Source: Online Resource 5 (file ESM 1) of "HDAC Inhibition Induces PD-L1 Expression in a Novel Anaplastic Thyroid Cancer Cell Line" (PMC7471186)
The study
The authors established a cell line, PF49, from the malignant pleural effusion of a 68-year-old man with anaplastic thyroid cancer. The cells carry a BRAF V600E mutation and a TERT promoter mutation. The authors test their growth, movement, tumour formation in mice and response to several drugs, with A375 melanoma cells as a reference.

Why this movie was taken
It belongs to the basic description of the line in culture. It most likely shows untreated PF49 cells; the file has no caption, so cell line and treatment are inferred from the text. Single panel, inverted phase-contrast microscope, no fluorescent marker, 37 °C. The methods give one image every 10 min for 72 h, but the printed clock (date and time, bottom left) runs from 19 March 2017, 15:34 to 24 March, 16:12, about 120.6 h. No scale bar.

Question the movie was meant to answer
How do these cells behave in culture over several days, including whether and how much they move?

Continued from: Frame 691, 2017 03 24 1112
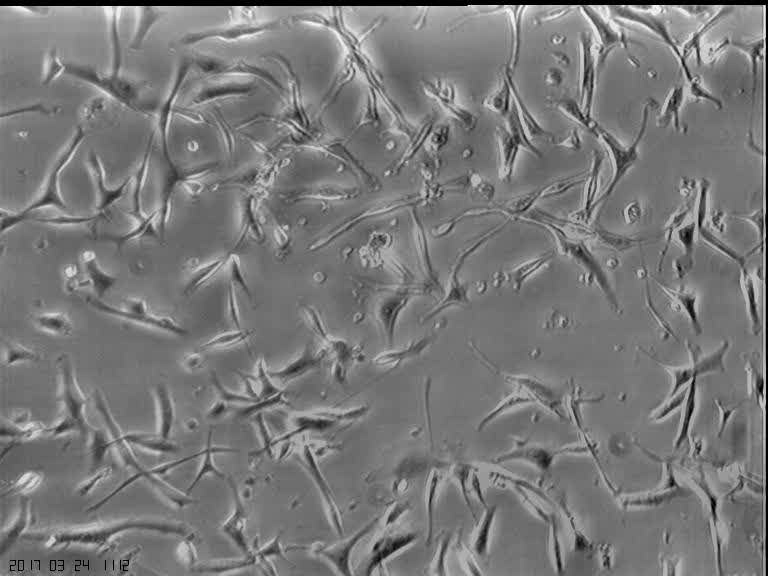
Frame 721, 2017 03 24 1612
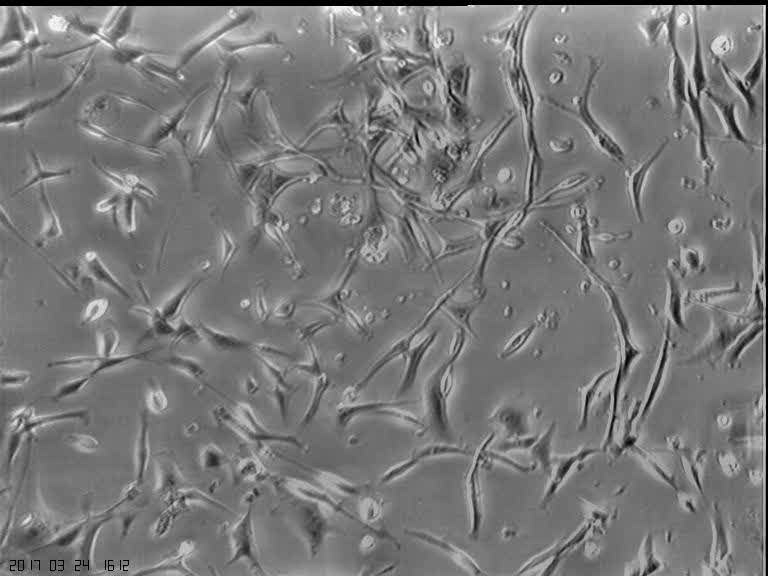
PF49 cells end the movie still rearranging, with no cohesive sheet. Above the centre, spindles gathered progressively from about 12:52 into a crowd so dense that cell borders are hard to separate, yet long processes still radiate from it. To its right, one or two elongated cells lay along a vertical line for hours, then joined others into a long chain reaching a hub right of centre by 16:12. Another curved chain formed farther right after 14:32. Traction and contact guidance probably align cells faster than weak junctions can hold them. The arch below centre, by contrast, was gone by 12:12.

At left, two bright spheres seen at 13:32 were replaced by elongated cells within an hour, consistent with re-spreading, possibly after division.

The central granular clump remains, while the second broke into pieces that shifted right by 13:32, then stayed, supporting dragged debris.

Over five days these cells remained motile and the area they occupy grew about tenfold, from 4 to 43 per cent of the field, starting from about 14 cells. It doubled about daily until early on 22 March, but the later pace would need three days or more per doubling. Overlap hides some late growth, and immigration and death prevent calculating a true doubling time.

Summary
PF49 cells (identity and untreated state inferred) behave as single, motile, mesenchyme-like cells that divide while continually making and breaking contacts. On 19 March at 15:34 about 14, mostly slender spindles, lay apart. By 20 March at 06:44 nearly 30 were in view, many now short or several-armed, so the spindle is one transient state. Counts reached about 80 by 22 March at 04:12 and probably well over 100 by 23 March at 18:52. The area they occupy rose from 4 to 27 to 43 per cent of the field by 22 March at 04:12 and the end: about one doubling a day at first, then one in three days or more. Rounded cells that became doublets and then flatter cells support division, while others that turned granular suggest some death.

From 21 March cells joined into chains, knots and loops, most of which dissolved within hours. On 24 March a packed group had opened into a loop by 04:32, and a new crowd had formed by 16:12. Probably actin-driven fronts and myosin-driven rear retraction provide traction that outlasts weak junctions. No cohesive sheet formed, and bare surface remained.

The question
Partly answered. The cells clearly move, individually and persistently, for all five days. Between 19 March at 15:34 and 20 March at 06:44 the arrangement was lost; by 23 March at 09:12 one cell had drawn out and retracted a tail; by 24 March at 16:12 they were still rearranging. Debris that stays put for many hours rules out stage drift as the cause, and proliferation is evident across the frames.

How much they move is known only in cell lengths. One cell advanced about its own length in nearly three and a half hours. Over the sparse first 30 hours, followed outlines covered close to one typical cell length an hour along their paths but only about 0.4 in net displacement, so cells turn often; errors in following outlines make the path figure approximate. There is no scale bar, identities are lost once cells crowd, immigration and death prevent a true doubling time, and without A375 or a drug comparison, relative motility is unknown.

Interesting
1. Cells form chains while much of the surface is bare. This could reflect weak adhesion plus guidance along neighbours; in neural crest, a switch from E- to N-cadherin makes cells separate after contact [PMC4552721]. I am confident about the turnover, but not the mechanism. Staining E- and N-cadherin, blocking N-cadherin and measuring contact lifetimes would test it.

2. Some fine strands and alignments kept nearly one line for hours (about five on 24 March), while other strands vanished within about half an hour. Migrating cells can leave retraction fibres in their wake [PMC9786993], which later cells might follow. Persistence is fairly clear; re-use is a guess. Membrane and fibronectin labelling with cell tracking would show whether cells follow these lines more often than chance.

3. Rounded cells had different fates. Some re-spread or formed doublets; one large cell stayed round for about 16 hours on 22 March, against about one hour for mitosis in HeLa cells [PMC3180452]; others became granular on 23 March and did not re-spread. Growth also slowed from 22 March, as small spheres and granular bodies accumulated. Arrest and death could link these, but crowding, unchanged medium or emigration could also slow growth; my confidence is low. Histone-GFP with a caspase reporter would separate these.

